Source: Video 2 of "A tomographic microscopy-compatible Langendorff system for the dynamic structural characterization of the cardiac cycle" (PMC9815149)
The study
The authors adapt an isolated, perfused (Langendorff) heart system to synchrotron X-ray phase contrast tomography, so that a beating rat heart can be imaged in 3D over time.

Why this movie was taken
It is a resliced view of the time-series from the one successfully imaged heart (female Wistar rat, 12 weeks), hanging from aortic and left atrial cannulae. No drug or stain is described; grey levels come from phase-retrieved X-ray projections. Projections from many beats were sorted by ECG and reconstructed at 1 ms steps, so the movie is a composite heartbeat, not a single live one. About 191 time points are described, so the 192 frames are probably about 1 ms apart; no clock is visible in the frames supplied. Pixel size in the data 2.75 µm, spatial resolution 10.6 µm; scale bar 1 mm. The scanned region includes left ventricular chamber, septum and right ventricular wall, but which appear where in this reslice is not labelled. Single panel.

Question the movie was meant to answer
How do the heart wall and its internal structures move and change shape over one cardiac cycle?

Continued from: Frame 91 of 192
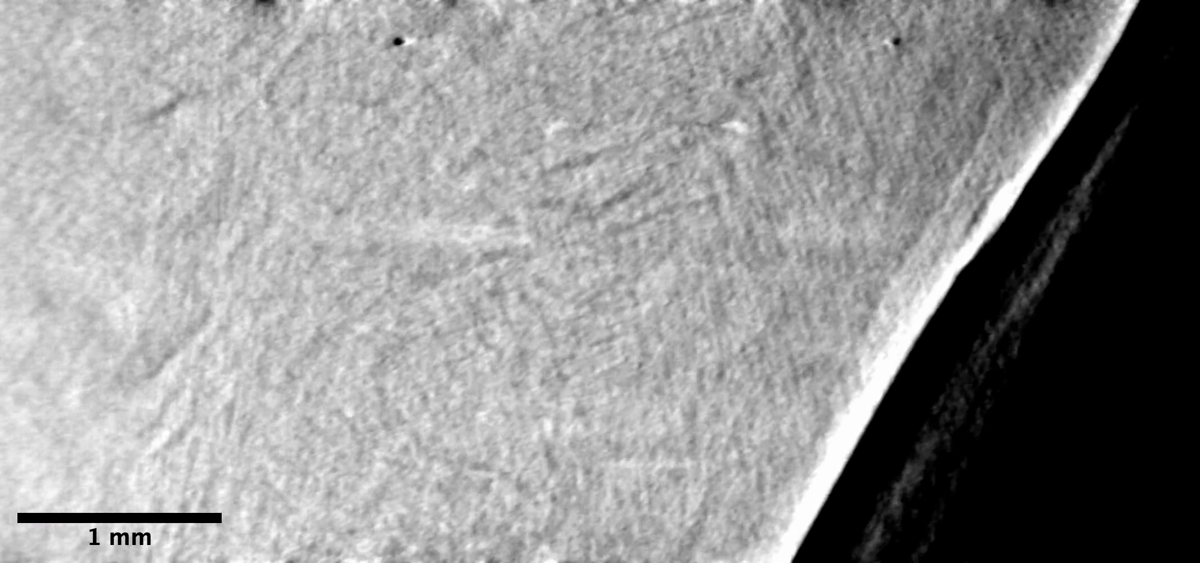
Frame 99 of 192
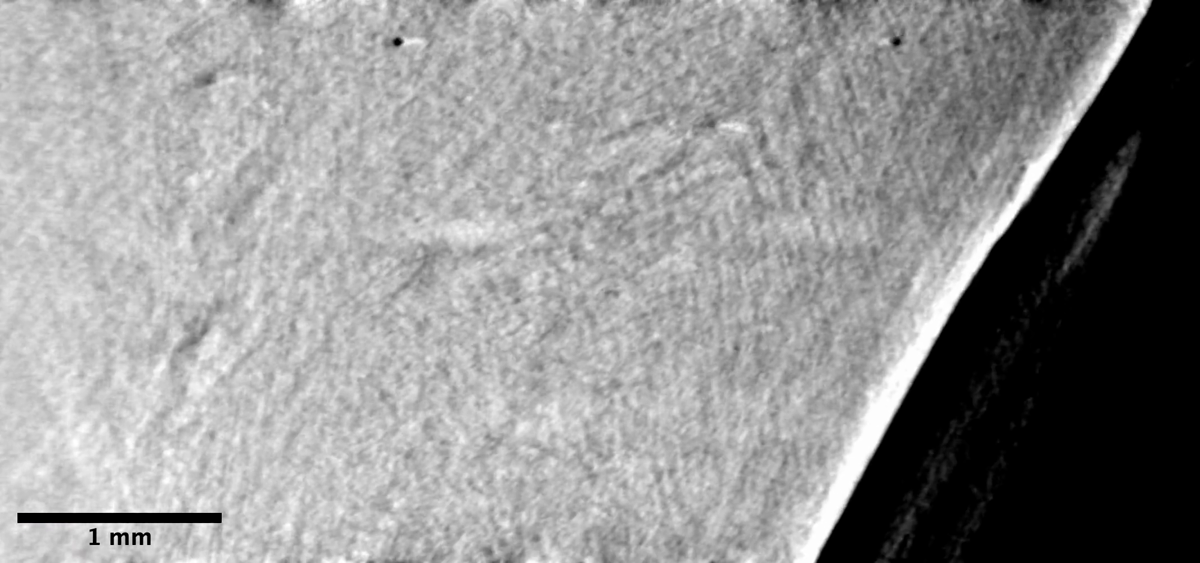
The wall continues its outward return at a fairly steady pace, as relaxing muscle recoils or the hanging heart swings back. One end of the surface recovers about 0.1 mm over 8 ms and the other only about 0.06 mm, so some pivoting resumes.

Sliding along the wall is now clearer than outward motion. The shallow bend travels about 0.2 mm along the surface and softens, while the uppermost deep cleft moves about as far the same way, plus about 0.1 mm outward. This shared lengthwise shift suits untwisting or re-lengthening muscle, though whole-heart rotation could contribute. The lower deep cleft shifts less and shortens, so layers may shear or leave the plane unequally.

The arch's steep limb reappears by frame 94, weakening my earlier reading that the arch was simply carried away. Its apex barely moves while its gentler clefts reorganise into a steeper, parallel set, so successive parts of a curved sheet system are probably crossing the plane. The bright streaks there stay fixed and may be artefacts. Wall thinning remains unproven.

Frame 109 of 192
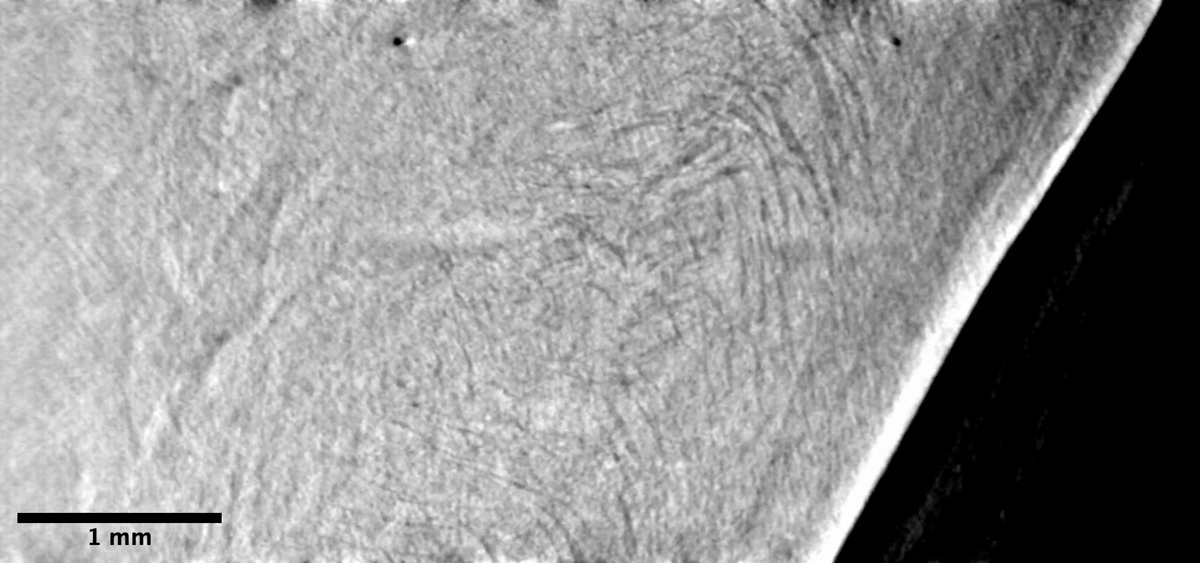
The wall's outward recoil slows slightly, although it has regained only about a quarter of its inward travel. Its surface returns 0.05–0.08 mm in 10 ms, in small, even steps, and its bend flattens further. Muscle tension is probably falling, but this is too little return to call relaxation or refilling nearly complete. Swing of the hanging heart dying away could also slow it.

The slower muscle resolves much better. The nested arch, faint at first, fills out between frames 102 and 106 into many curved clefts whose steep limb lengthens beside the superficial layer, while its apex stays nearly in place. Short, variously oriented clefts spread through the middle muscle. Less blur explains part of this, but new strands join the outer arch, so residual untwisting or lengthwise motion is probably still bringing sheets into the plane. Clefts widening as myocytes lengthen is possible but unproven.

The two deep clefts, probably fluid gaps along the trabeculated inner surface, move outward by about 0.12–0.14 mm, slightly more than the outer surface, and the lower one stretches into a long, thin oblique boundary. This is the first hint of wall thinning, as early refilling would produce, though a shifting cut could mimic it.

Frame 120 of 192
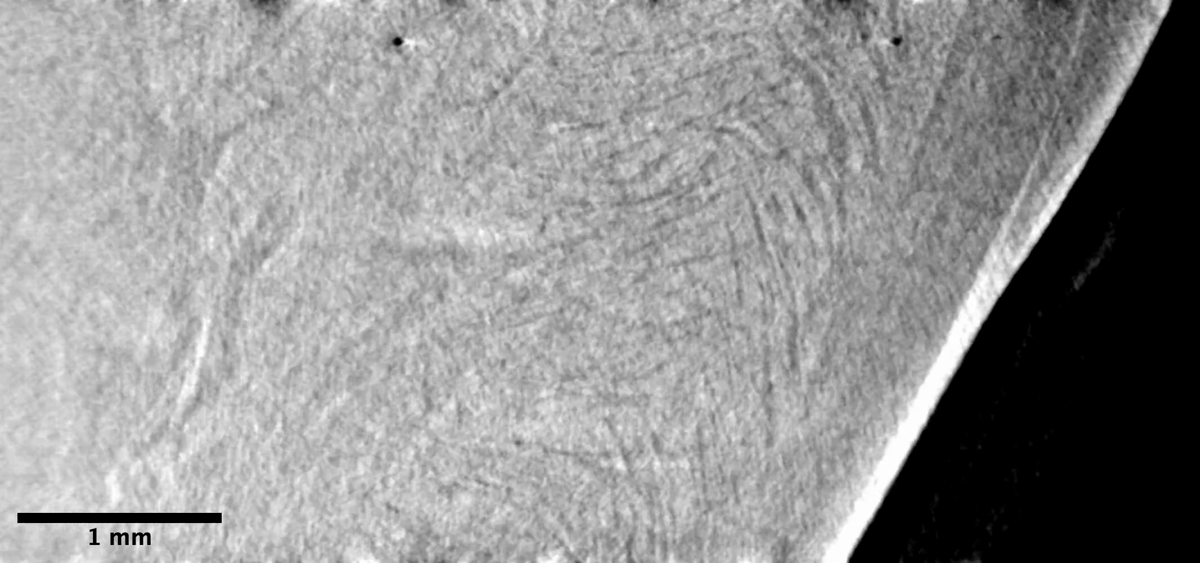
The wall's outward return fades towards a pause although only about a third of the inward travel has been recovered, so the muscle is far from its starting geometry. Over 11 ms its surface moves only about 0.04 mm at one end, stalling after frame 115, while much of the rest creeps out 0.06–0.09 mm. The companion ECG shows only small undulations here. Active relaxation may be largely over while the ventricle is still little filled, as in an early diastolic lull, but swing of the hanging heart could add to the pause. This unequal recovery keeps a shallow bend in the surface; pure rigid swing would not bend it.

Beneath the surface, a wedge of less dense tissue and a thin line just inside the outer layer become distinct from about frame 113. They resemble the early-beat arrangement, probably because a similar part of the layer is back in the plane.

The arch keeps its apex while its gentle limb fills with fine parallel clefts and nearby short clefts fade, so sheets are still crossing the plane. Deep down, at the probable inner surface of the wall, the clefts join by frames 116–120 into a steeper, S-shaped boundary that does not shift clearly outward. The earlier hint of wall thinning is therefore not sustained.

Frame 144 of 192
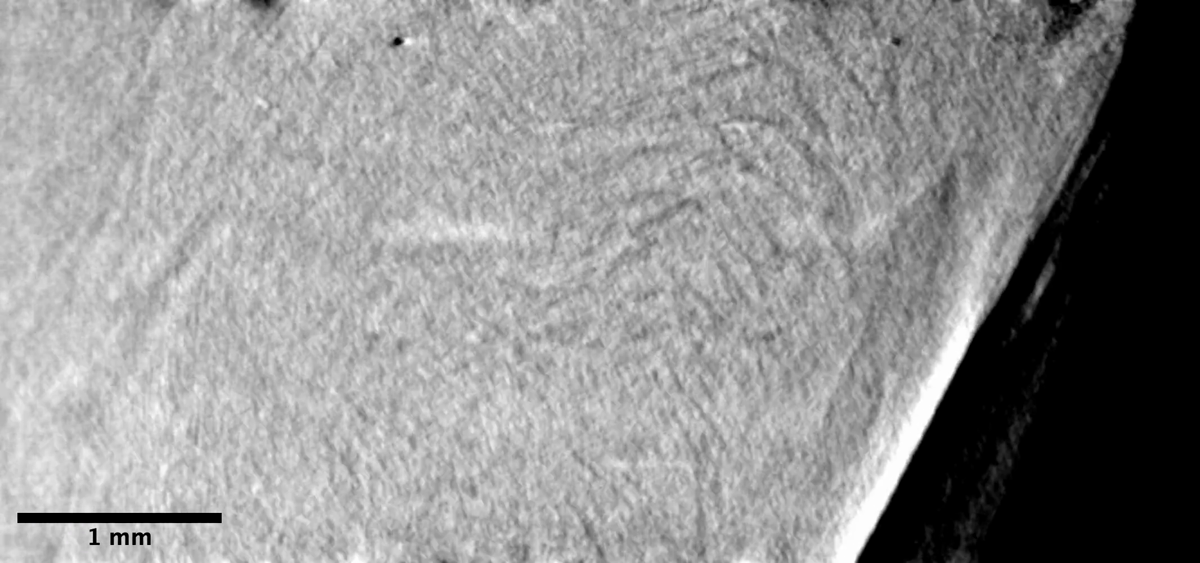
The wall's return has paused, and the surface bends at one end only. That end moves inward by about 0.17 mm, mostly after frame 128, while the other stays nearly still or edges outward by 0.04 mm and the stretch between shifts inward by 0.05 mm or less. The shallow hollow becomes a gentle convexity because this end folds in, not because the middle bulges out. Rigid swing cannot do this alone; residual twist or lengthwise motion bringing a curved region into the plane is likely, and local tension in the muscle is possible. The companion ECG shows no large deflection here, so the pause falls in mid-diastole, when a ventricle that is neither contracting nor filling fast would change little.

The less dense wedge beneath the surface extends lengthwise, then sharpens into a tapering band with denser tissue outside it, much like the opening arrangement. The detached strip outside the wall may be fluid or a motion ghost, so I do not read it as peeling tissue.

The arch's steep limb fades after frame 132, leaving mainly the curved crown and gentler clefts, while the deep S-shaped boundary breaks into faint oblique lines. Muscle layers are still crossing the plane, so sheet reorientation remains unproven.

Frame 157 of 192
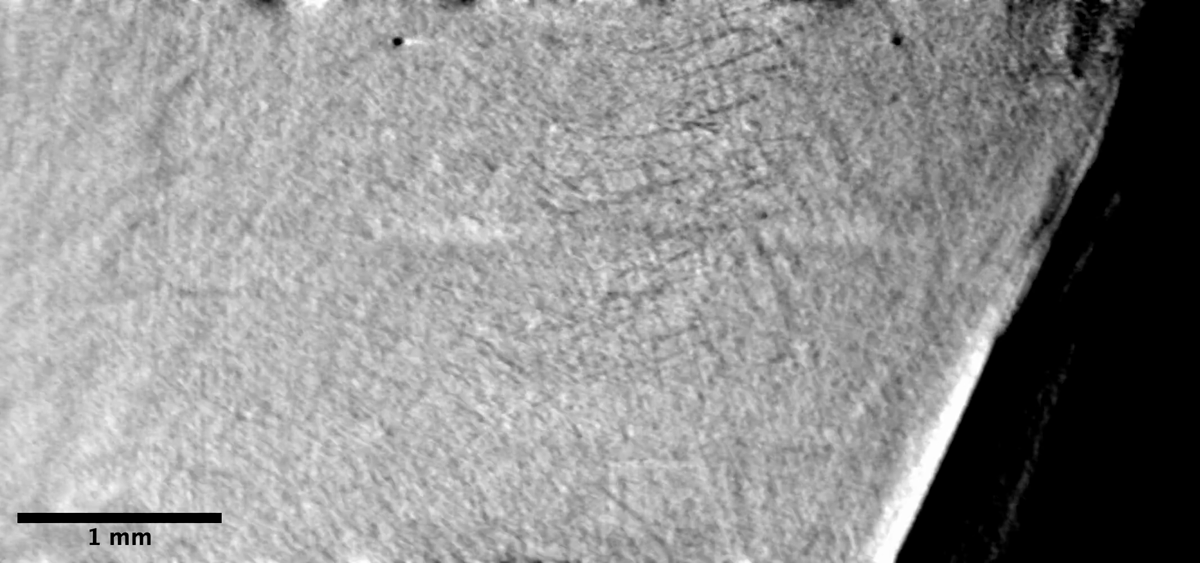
The wall starts a second outward stroke, led by the end that had stayed still during the pause. That end moves out by about 0.15–0.18 mm over 13 ms, slightly faster after frame 148, the middle by roughly 0.1 mm, and the end that had folded inward by only a few hundredths. The late inward fold is therefore not undone; it becomes the pivot about which the wall tilts. The stroke begins while the companion ECG is still free of large deflections, so it belongs to late diastole. Passive filling or atrial contraction stretching the relaxed wall would suit this timing, but no atrial signal is distinct in the trace, and whole-heart swing could also tilt the surface.

The less dense band beneath the surface shrinks by frame 148 and is almost gone by 153, while a thin dark gap appears under the outermost layer nearer the pivoting end. The band probably leaves the plane; closure is unproven.

The nested arch sharpens into a chevron, with short parallel clefts in its steep limb, then gives way by frames 155–157 to fine, gently sloping, branching clefts. As the deep boundary also fades, differently oriented sheets are probably still entering the section, with clefts between relaxed aggregates perhaps opening slightly.

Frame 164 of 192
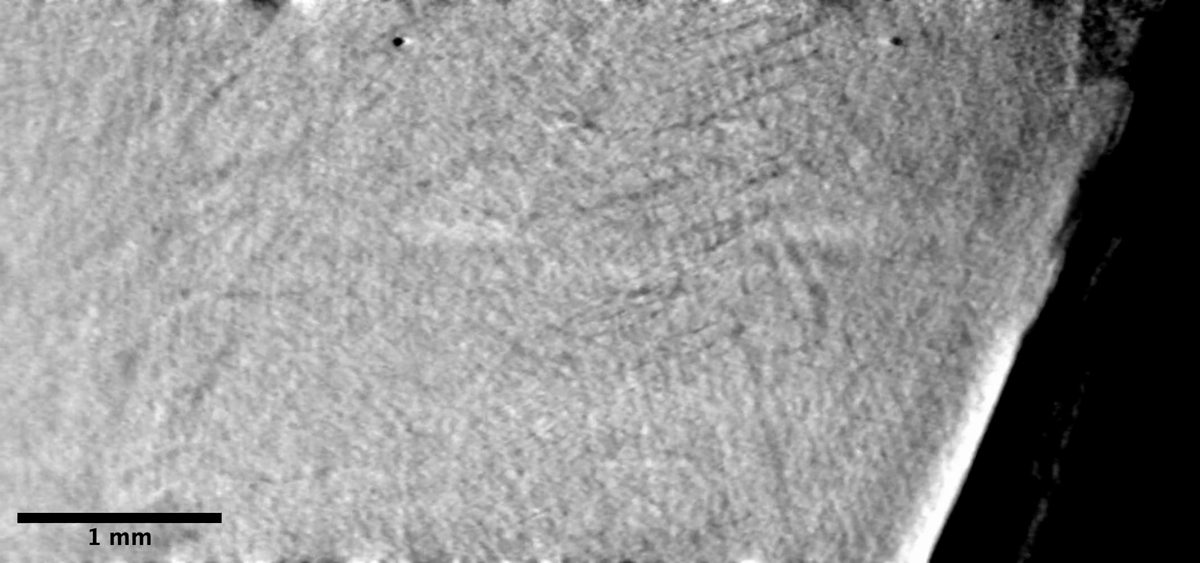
The wall keeps swinging outward and pivoting, now about twice as fast: the moving end of its surface travels roughly 0.15 mm in 7 ms, in fairly even steps, while the steadier end shifts only a few hundredths. Filling or elastic recoil of relaxed muscle could drive this, but such a steady tilt also suits swing of the hanging heart. Near the steadier end, the strip over the dark gap fades and leaves a notch in the surface, so that gap was probably a groove or fluid film at the surface rather than a space inside the muscle.

The fine, branching clefts give way to fewer, longer, nearly parallel ones with a steeper slant, and a narrow, steep strip bounded by two clefts appears beside them and drifts outward. Deeper in, oblique clefts return from about frame 161. Such rapid replacement favours sheets crossing the plane, through untwisting or lengthwise motion, and weakens my suggestion that clefts were opening.

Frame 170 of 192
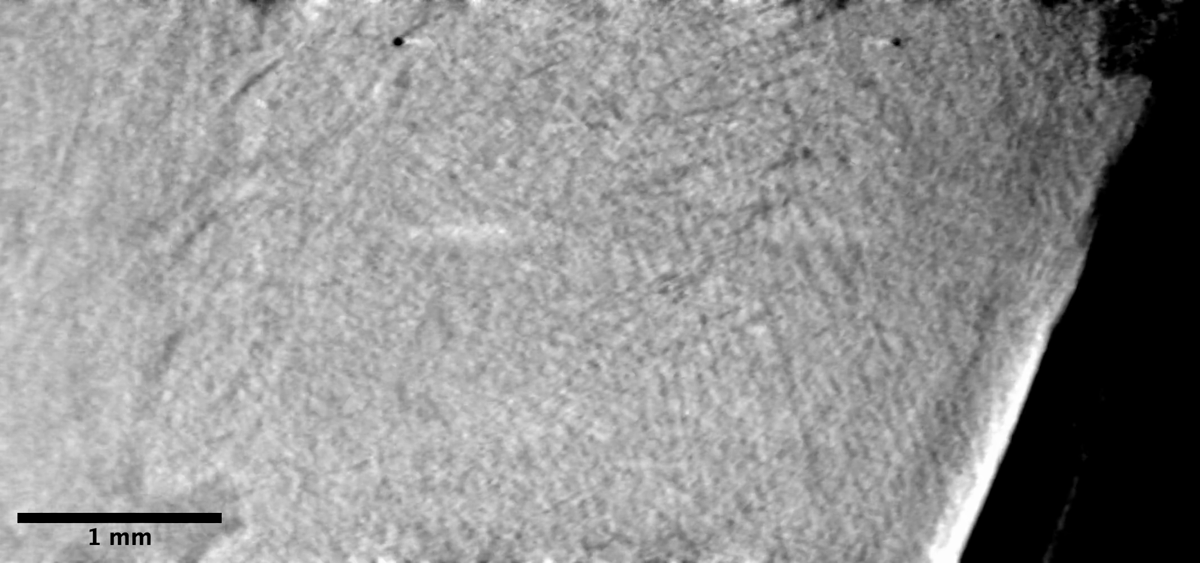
The wall's outward return now takes in its whole surface, so it translates more and pivots less. The end that had stayed steady joins in, moving about 0.08 mm over 6 ms, mostly after frame 165, while the faster end covers roughly 0.15 mm in fairly even steps. Relaxed muscle re-lengthening and refilling could push the wall out like this, as could the hanging heart swinging back.

Beneath the surface, a less dense band appears from about frame 166, lengthens and darkens by 169–170. It recalls the opening arrangement, which supports the idea that the earlier band left the plane rather than closed for good.

The parallel clefts and steep strip in the middle muscle fade into finer texture, while deeper oblique clefts strengthen into a broken, curved boundary. Since these opposite changes happen during the same motion, blur alone is unlikely; sheets are probably still crossing the section as the heart nears its starting geometry, though the arch region has not fully cleared.

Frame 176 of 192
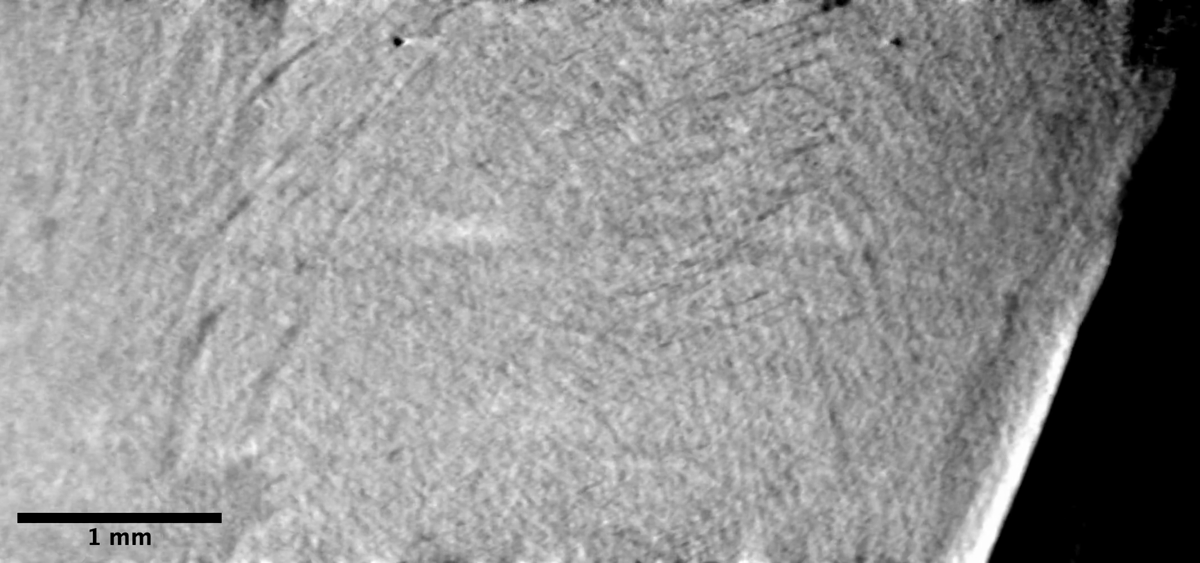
The wall keeps moving outward, now almost as one piece: over 6 ms its surface advances about 0.14 mm at the faster end and 0.1 mm at the other, in even steps with no sign of braking. The companion ECG is still before its next steep deflection, so late diastolic refilling of relaxed muscle fits the timing, with swing of the heart possibly added.

Between the deep and superficial layers, gently sloping parallel clefts return and lengthen, then bend near the superficial layer into a steeper limb, rebuilding part of the nested arch. On the deep side, long oblique clefts sharpen along the wall's inner border, and below them a scalloped, less dense pocket stands out. Together they look like trabeculae with chamber fluid between them, as at the start of the beat. Because they emerge at unchanged speed, the structures are probably crossing the plane rather than escaping blur; gaps opening as the chamber fills could contribute. The deep clefts move outward by about 0.1–0.2 mm, as much as the surface or more, so local thinning is possible but unproven.

The less dense band beneath the surface travels with it and gains a dark, narrow tip, so it is being carried rather than clearly filled.

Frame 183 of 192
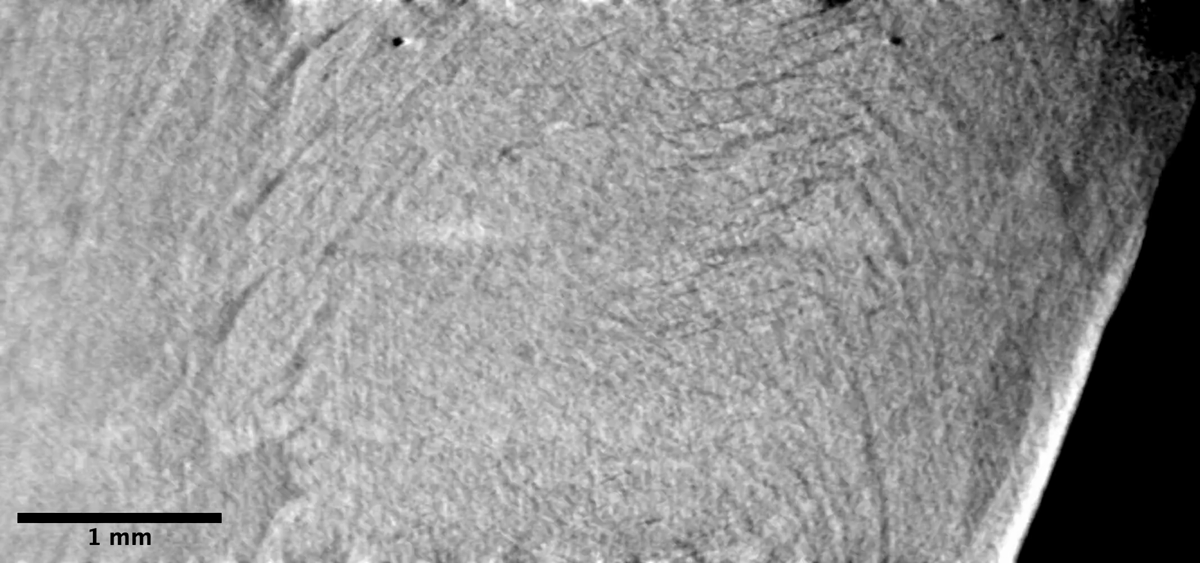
The wall keeps moving outward almost as one piece: over 7 ms its surface moves about 0.12 mm along its length, a little slower than before but without clear braking. In the companion ECG the next steep deflection begins during this interval, so the wall is still expanding as the ventricle is probably being activated again. Filling in progress, or momentum of the heart swinging back, would outlast the first electrical signs because force takes time to develop. The notch in the surface largely smooths out.

The nested arch is rebuilt around a nearly fixed apex. Its gentle limb fills with wavy, stepped clefts while its steep limb strengthens and a long cleft extends beside the superficial layer. On the deep side, the oblique clefts multiply into a parallel set and move outward by about 0.15 mm, much like the surface, so thinning remains unproven. Continued untwisting or lengthwise motion is probably carrying curved sheets into the plane. Below this set, the less dense pocket gains a sharper, rounded margin, which supports chamber fluid between trabeculae rather than an isolated vessel.

The band beneath the surface travels with it, but its narrow tip fades and it broadens into a patchier zone, which suits a changing cut better than filling.

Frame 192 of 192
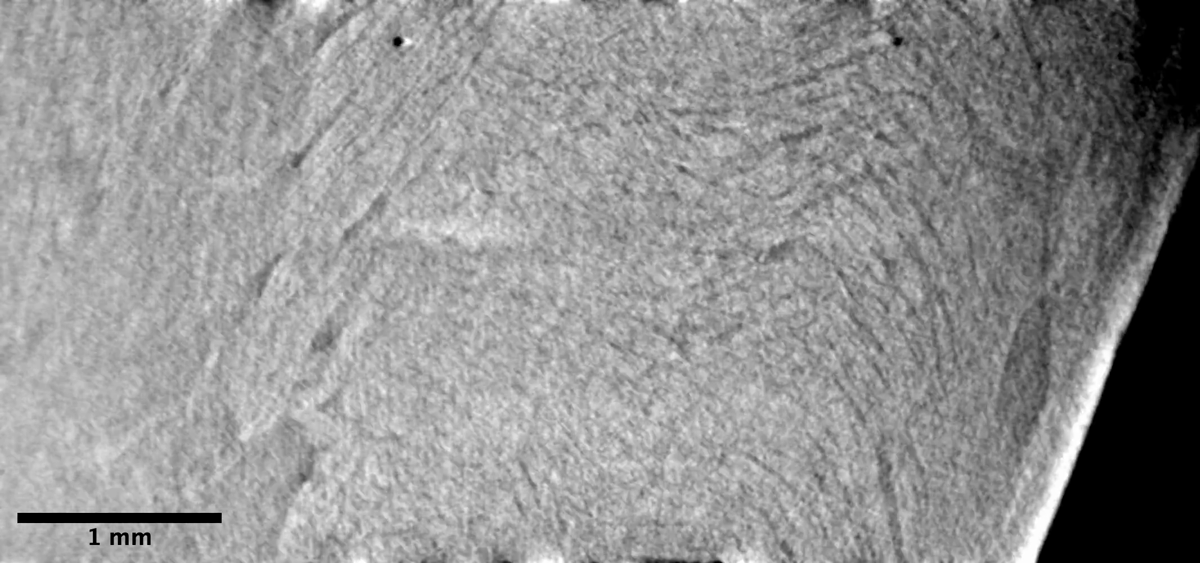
The wall's outward return is braking as the beat closes, probably because the ventricle is nearly filled and about to contract again, though a hanging heart reaching the end of its swing would slow too. The whole surface advances about 0.1 mm in 9 ms, with over half of that in the first 4 ms and almost none in the last, while the companion ECG climbs to its main peak.

The less dense patch beneath the surface contracts into a sharp spindle, roughly 0.7 mm long, with a fine cleft running from its tip. This resembles the opening arrangement. Because it now tapers at both ends, an obliquely cut coronary vessel regains weight over a chamber recess.

The nested arch persists while its gentle limb changes from stepped clefts to smoother curves. Deeper clefts lengthen, with short, wider segments that are probably fluid gaps between trabeculae at the inner surface. Slower motion explains some of this clarity, and sheets crossing the plane probably the rest.

The layers thus nearly regain their starting geometry, as expected of a cyclic composite; wall thickening and sheet reorientation remain unproven in this single section.

